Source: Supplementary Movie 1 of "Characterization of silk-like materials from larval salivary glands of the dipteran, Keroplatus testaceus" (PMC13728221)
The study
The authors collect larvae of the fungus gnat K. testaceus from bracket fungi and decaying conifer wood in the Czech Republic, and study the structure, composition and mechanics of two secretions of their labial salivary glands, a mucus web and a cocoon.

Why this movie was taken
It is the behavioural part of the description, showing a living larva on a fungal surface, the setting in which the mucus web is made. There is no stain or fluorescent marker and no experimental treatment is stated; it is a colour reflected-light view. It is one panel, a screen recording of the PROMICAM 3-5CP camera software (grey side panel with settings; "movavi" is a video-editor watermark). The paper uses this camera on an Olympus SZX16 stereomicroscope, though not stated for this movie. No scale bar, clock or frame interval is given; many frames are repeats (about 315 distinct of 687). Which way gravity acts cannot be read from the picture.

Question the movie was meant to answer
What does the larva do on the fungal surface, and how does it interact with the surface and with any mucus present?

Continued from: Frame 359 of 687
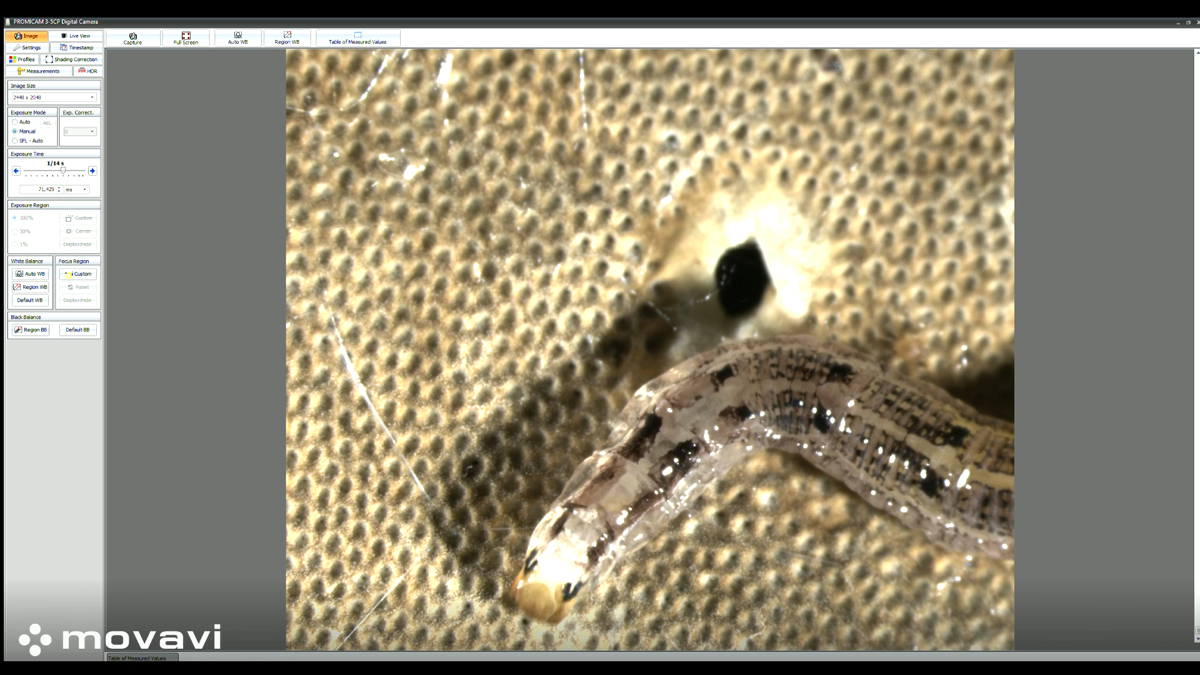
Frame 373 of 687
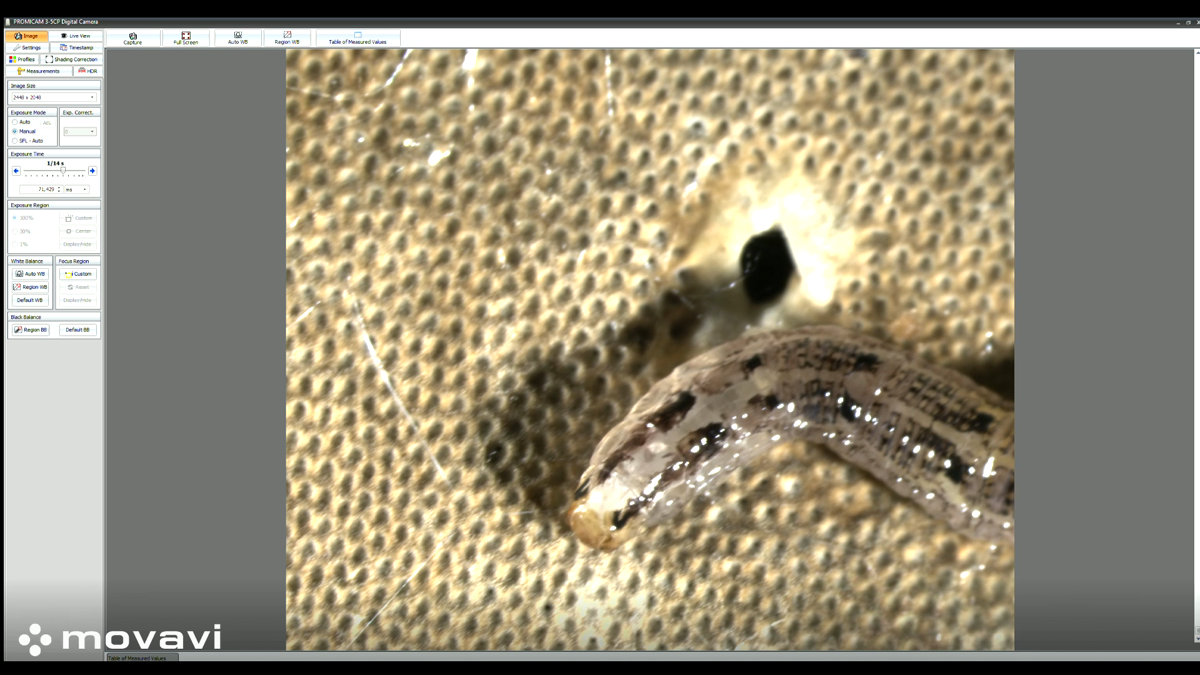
The larva ends its reach by pulling its head back from the patch of pores. Relative to the fungus, the head first holds still, withdraws quickly, slows, then nearly stops. The dark marks at the bend barely move against the pores, and the stretch between the head and the first large paired marks shortens by between a quarter and a third. The front segments therefore telescope against a braced body, probably through longitudinal muscle contraction. This is the same reach-and-withdraw cycle as before, with no net crawling.

As it slows, the amber capsule turns slightly and looks rounder, and small folds are again clear in the soft collar, as expected if the head is partly drawn in, although less motion blur also sharpens them.

No strand stretches between the retreating mouthparts and the pores, and the long thread stays put on the fungus, so this pull shows no spinning or tugging. The vacated pores look bright, perhaps from a wet film, but the retreating head may simply have exposed them to glare.

The small orange arthropod keeps creeping along the larva's flank toward the dark hole, by about one pore spacing.

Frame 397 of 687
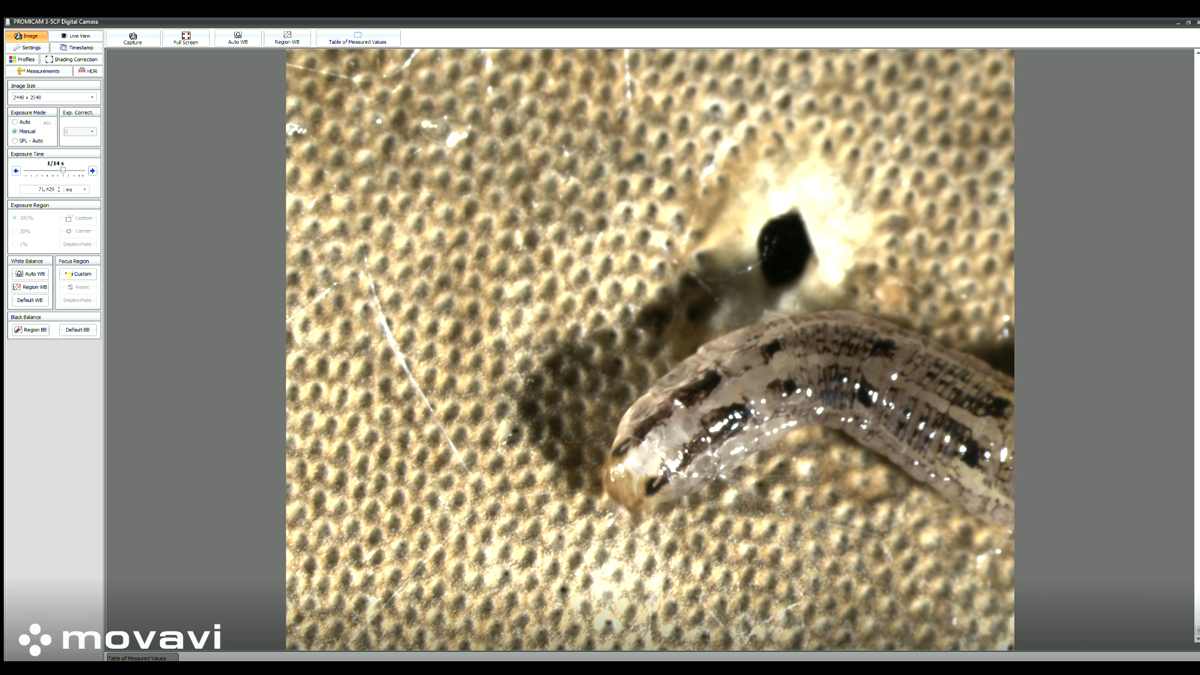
The larva pauses with its head over the pores, then pulls it back further, mostly late in the interval. The whole fungus drifts in the view, but against the pores the head retreats while the bend and first large paired marks stay nearly in place. Shortening is therefore concentrated just behind the head: the pale collar crumples and less of the amber capsule shows. Head-retractor muscles are probably drawing the capsule into this soft region, a more local action than the previous pull.

Before that withdrawal, the near-side dark mark becomes more exposed and glossy, suggesting a slight roll of the front body. A short bright strand appears briefly below the head, in the same place among the pores where a thread flashed during the earlier swing. It is therefore web already fixed to the fungus that caught the light, not mucus drawn out by this pull. Fine lines on the wet flank could be mucus or folds. The capsule ends more pointed, perhaps turned downward, without clearly resolved mouthparts.

The small orange arthropod advances a further pore spacing or so along the larva's flank toward the dark hole, and the larva does not visibly turn to it.

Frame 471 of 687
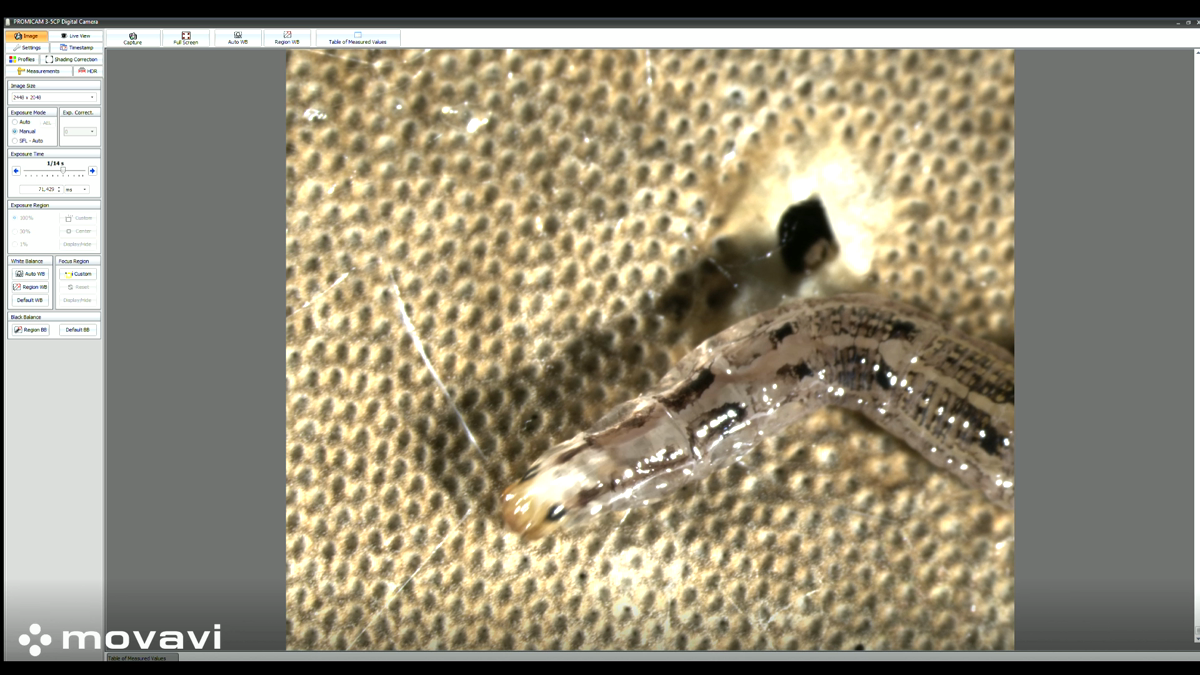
The larva re-extends its head in steps, undoing the last withdrawal and reaching well past its starting point. Against the pores, the head gains ground early, almost stops, advances again, pauses, then makes a larger push at the end. The bend hardly shifts and the first large paired marks move only slightly, yet the distance from those marks to the head nearly doubles. The soft front segments are therefore doing most of the stretching: the crumpled collar unfolds, a segment boundary opens into view and the amber capsule slides out. Probably the retractors relax while circular muscles drive body fluid forward, against the braced rear.

The head ends close to the long mucus thread, and another fine line beside it lies where a thread was seen before. The long thread brightens but keeps its position on the fungus, so contact or pulling is not established, and no new strand trails from the mouth.

The small orange arthropod crosses about four pore spacings, reaches the rim of the dark hole, puts thin pale appendages over the edge and climbs in, looking paler and ring-like once inside. Mites and other invertebrates commonly live in bracket-fungus fruiting bodies (PMC8257520), but this one cannot be identified. The larva's long reach continues away from it, so no reaction is visible.

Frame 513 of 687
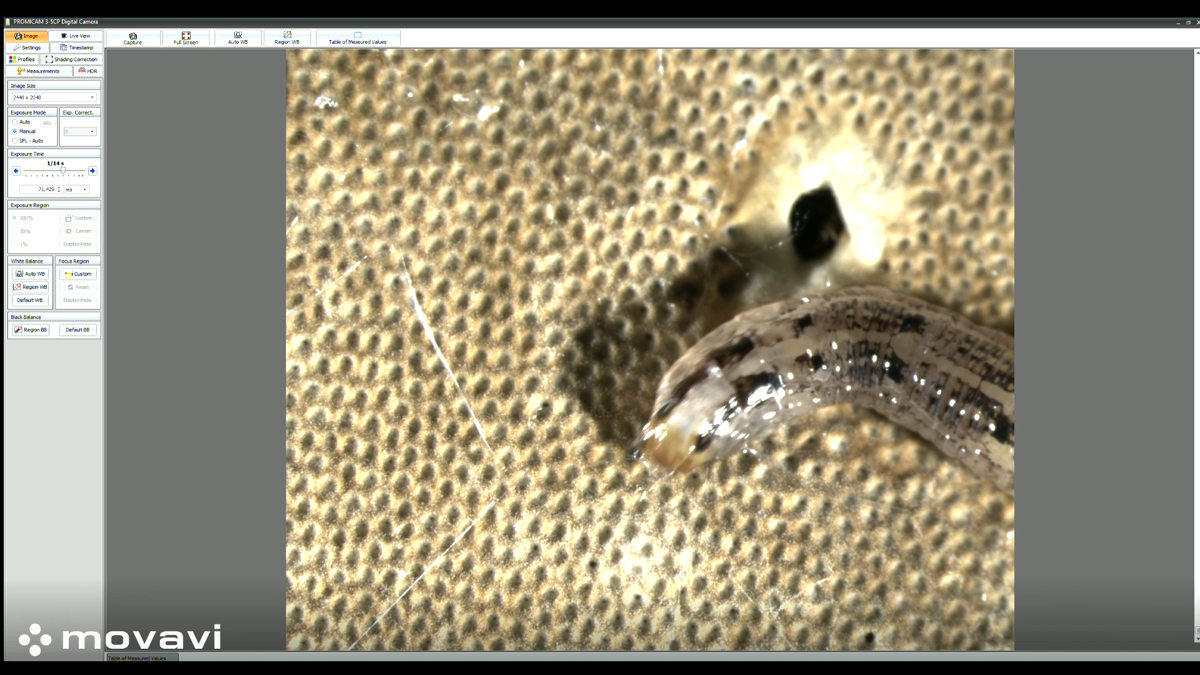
The larva abandons its long reach and draws its front end back in two phases. Against the pores, the head barely moves at first, retreats quickly, almost pauses, then slides back more gradually. The distance from the first large paired marks to the head falls by nearly half. Those marks also shift back somewhat, while the body at the bend hardly moves, so retraction involves more than the soft collar but still works against the braced rear. The straight front becomes an arch, probably because longitudinal muscles shorten more on the inner flank as fluid is displaced backward.

The long mucus thread stays fixed to the fungus, suggesting that any contact was weak or released. A fine glint or strand projects from the head's shadowed flank during the later withdrawal and travels with it. This may be adhering mucus, but it does not lengthen into a spun thread.

The small arthropod in the dark hole sinks from view: it shrinks and dims along the inner wall but is still faintly visible at the end, as an animal walking deeper into a cavity would be.

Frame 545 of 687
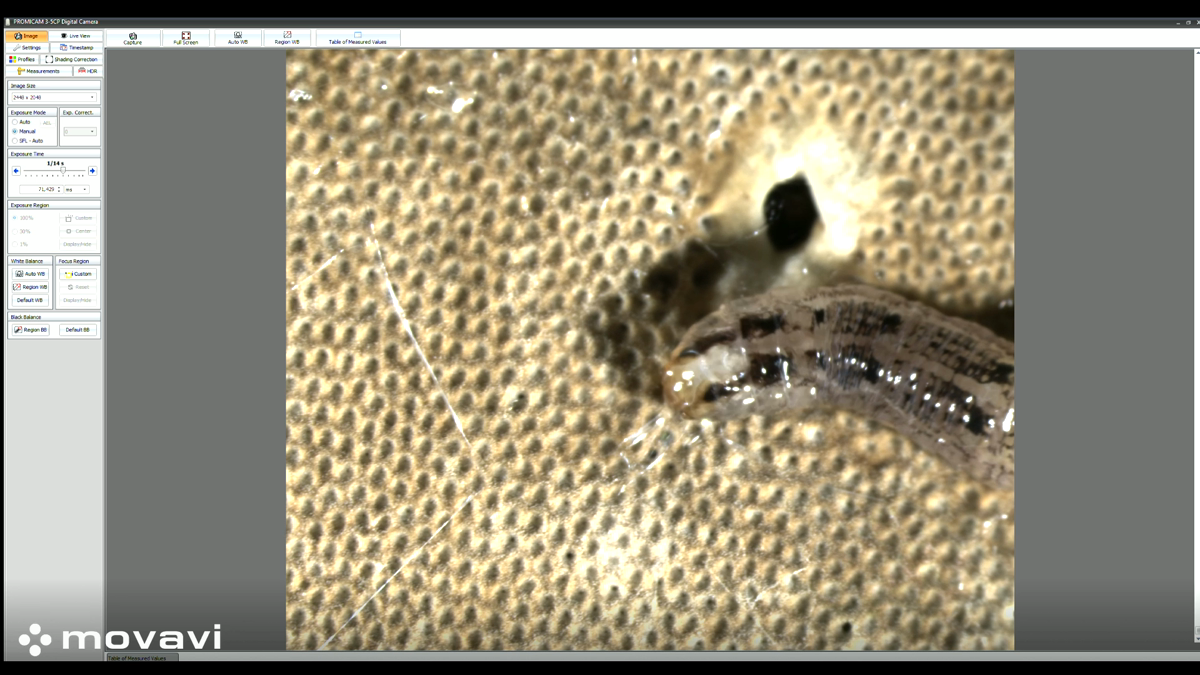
The larva pulls its head off the pores, and a glossy mucus bridge now spans the gap. The head moves back fastest at the outset, swinging out of the body bend, then eases back more and more slowly against the fungus. The larger body farther back stays nearly in place, so front longitudinal muscles and head retractors are probably acting against the braced rear.

The mucus appears within the first moments of the pull. One strand runs to the shaded flank of the head and a second, hooked one to its near side; their far ends lie where the head has just been. This is the strongest sign so far of material being drawn out between mouthparts and fungus. The main strand's far end lies about one pore from where the broad band was fixed when the head first reached it. That band already ran to pores the head had not visited in this movie, so the larva is probably at least partly handling older web here. Fresh labial gland secretion may be added, because the mouth opening is not visible.

The bridge dims, brightens, then becomes clear loops and branches, suggesting a slackening film rather than one spun fibre, though changing glare contributes. By the end its attachment to the head is uncertain. Feeding remains unseen.

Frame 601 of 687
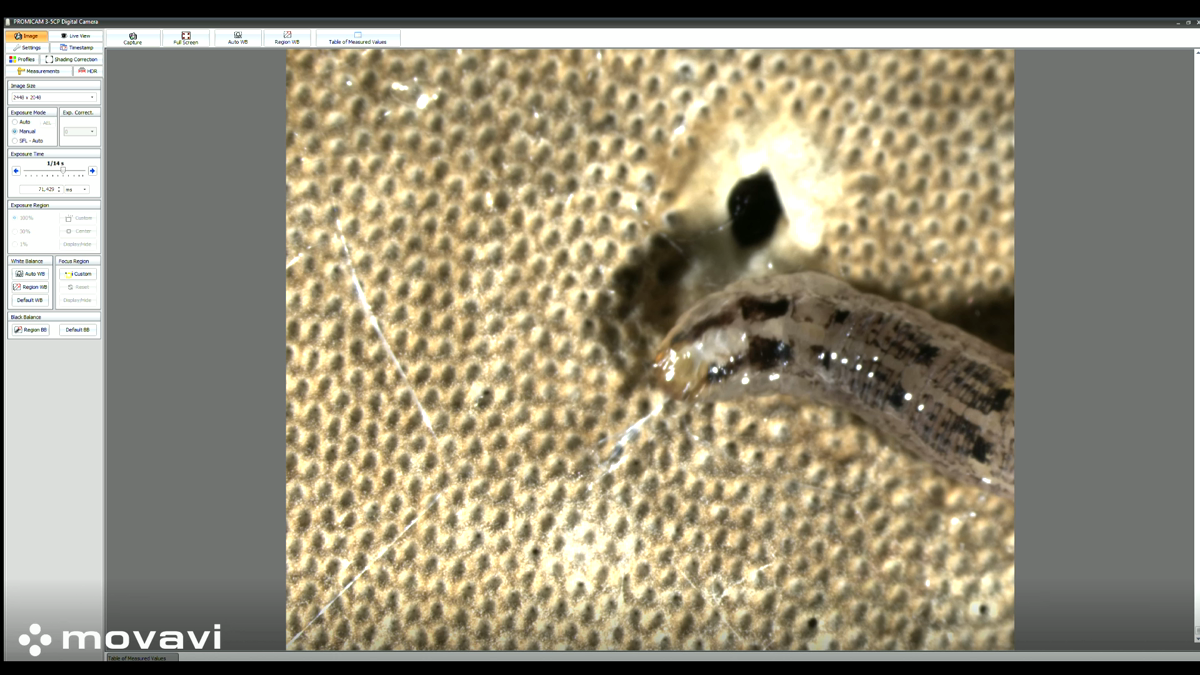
The larva stays connected to the mucus at its head while its trunk backs away behind it. After a small initial retreat, the head dips toward the attachment site as the front body arches, and then holds there with small adjustments. The first banded segment behind the large paired marks now slides rearward against the pores by three to four pore spacings, and the segment behind it starts later. The stretch from the paired marks to that banded segment lengthens by about a third. The rear brace has therefore shifted for the first time. Probably longitudinal muscles contract farther back, outside the view, or the rear slips, while the front is stretched between them and the head. Late on, the trunk eases slightly forward and the head withdraws as the front straightens.

The mucus first brightens as a broad film meeting the head, shortens as the head approaches, then forms a narrower, longer cord during withdrawal, its far end staying roughly in place on the fungus. This restores the link to the head that I called uncertain, and fits sticky mucus being gathered and stretched. Whether the mucus helps to hold the head while the trunk backs up is a guess. Lengthening from the mouth could also include fresh labial gland secretion, but thinning suggests that stretching alone may suffice, and glare could exaggerate the change. Swallowing is not visible.

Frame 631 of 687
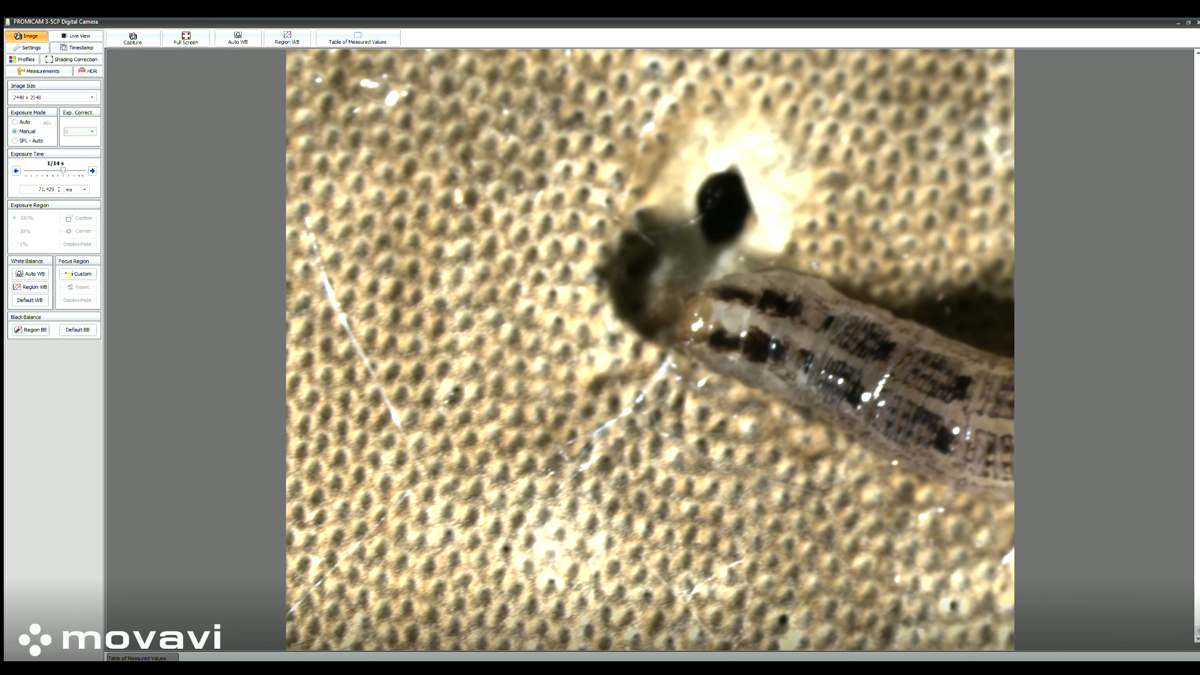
The larva keeps pulling its head back with the mucus in tow, stretching it into a longer, finer cord. Against the pores, its head retreats in steps, nearly stopping midway, while the first banded segment behind the large paired marks eases slightly forward, by less than one pore spacing. The spacing from head to marks, and from marks to the next dark patches, shortens, so several front segments telescope between a retreating head and a steadying trunk. After the trunk's rearward slide, this brings the front back after it, completing a small backward step. The arch also straightens, probably as contraction on its inner flank eases while longitudinal muscles shorten both sides.

The cord's far end holds its place on the fungus and its near end follows the head, strengthening the evidence for adhesive, extensible mucus linking the two. Its glossy contact beneath the head persists through most of the pull, but becomes unclear at the end. Stretching of existing mucus could explain the lengthening; fresh labial gland secretion remains possible. The cord does not visibly shorten into the mouth, so swallowing is not supported here.

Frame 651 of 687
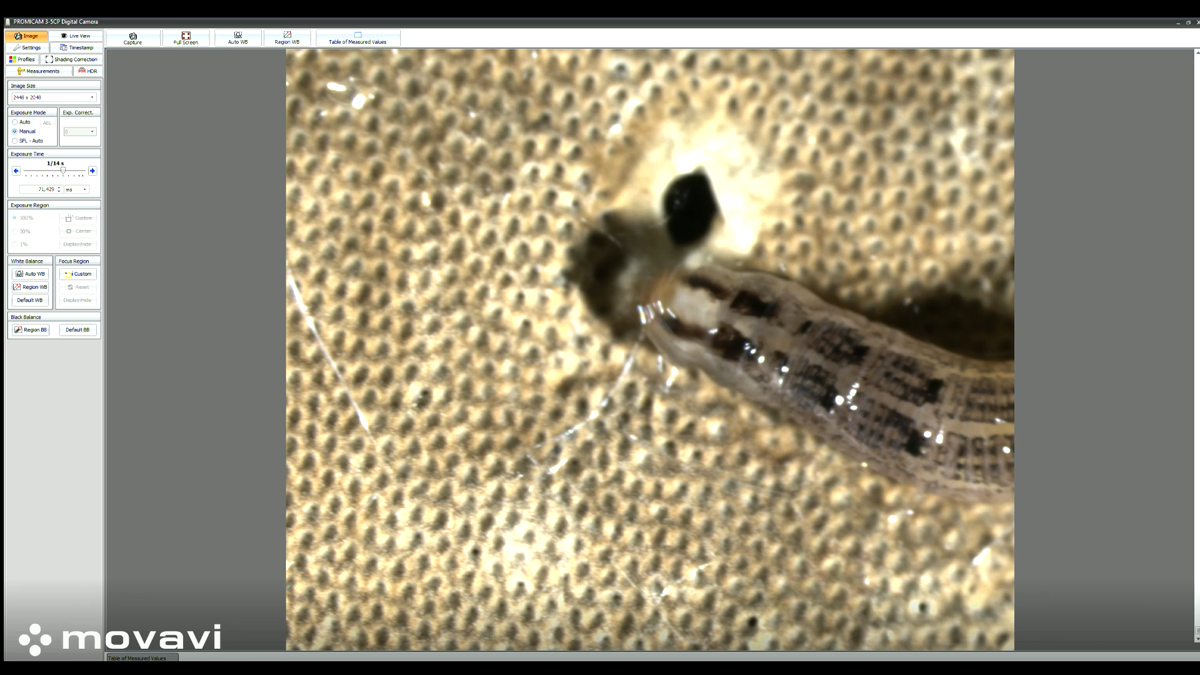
The larva stops pulling back and works its head at the end of the mucus cord. Against the pores, the head and first large paired marks stay close to their earlier positions, with small back-and-forth shifts; then, in the last few frames, the head tips quickly away from the cord, toward the dark hole. The amber capsule becomes less exposed and the near flank of the soft collar bulges out. Head and front body-wall muscles are probably shortening unevenly to turn the capsule, while the trunk, now still, serves as the brace again.

For most of the interval the cord again reaches the underside of the head, so the contact I called unclear probably survived the pull. It keeps roughly the same length but bows slightly, suggesting lower tension and fitting the end of the withdrawal. When the head finally tips, the cord's near end stays where it was instead of following, a first hint that the mouthparts are letting go. Bright streaks fan across the turning head; they could be mucus threads between mouthparts and skin, but moving glints on wet folds would look similar. The cord neither lengthens from the mouth nor shortens into it, so neither secretion nor swallowing is shown.

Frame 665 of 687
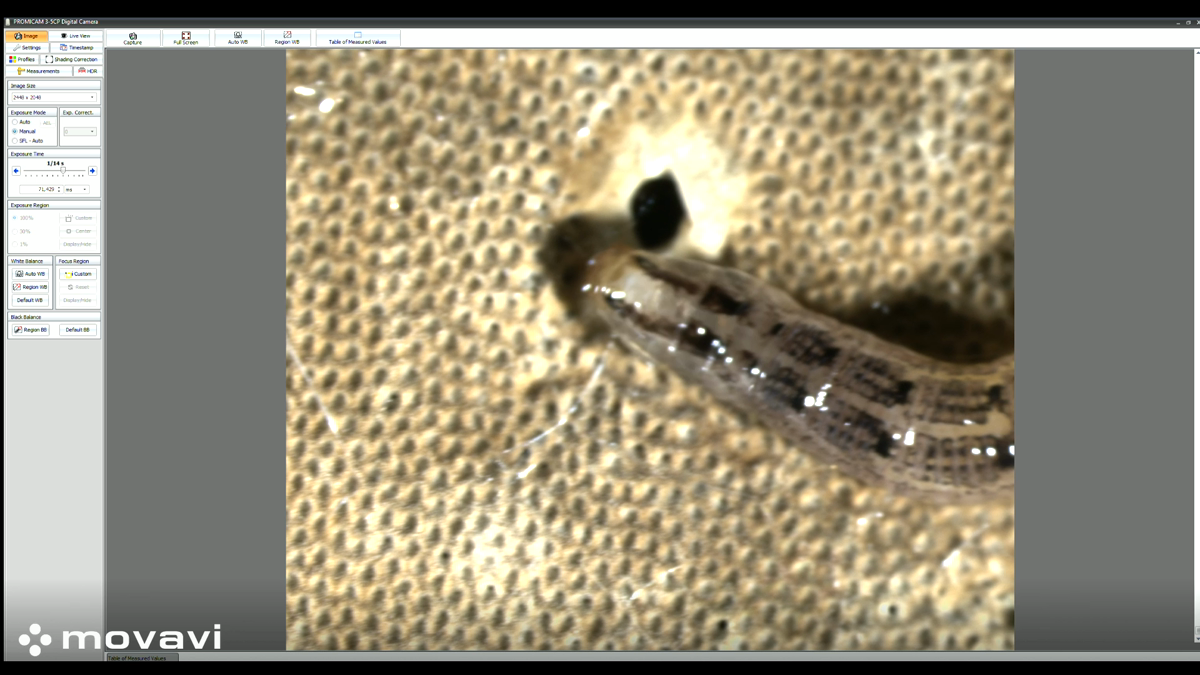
The larva untucks its head and swings it away from the mucus cord, toward the dark hole. The turn happens mostly at the start; the head then holds there, creeping slightly farther out. Against the pores, the first large paired marks and the body behind them stay almost fixed, so the action is confined to the collar and head. Muscles along the flank facing the hole probably shorten to aim the capsule, while the head retractors ease and more amber cuticle slides out.

The cord does not follow. It keeps its position on the fungus, and its near end now sits beneath the collar's flank, well behind the mouth region. The mucus has probably come free of the mouthparts or is stuck to the underside, although a link hidden beneath the head remains possible. The earlier bright fan resolves into glints along the head and its dark side stripe, so reflections now seem likelier than threads. Neither spinning nor swallowing is visible.

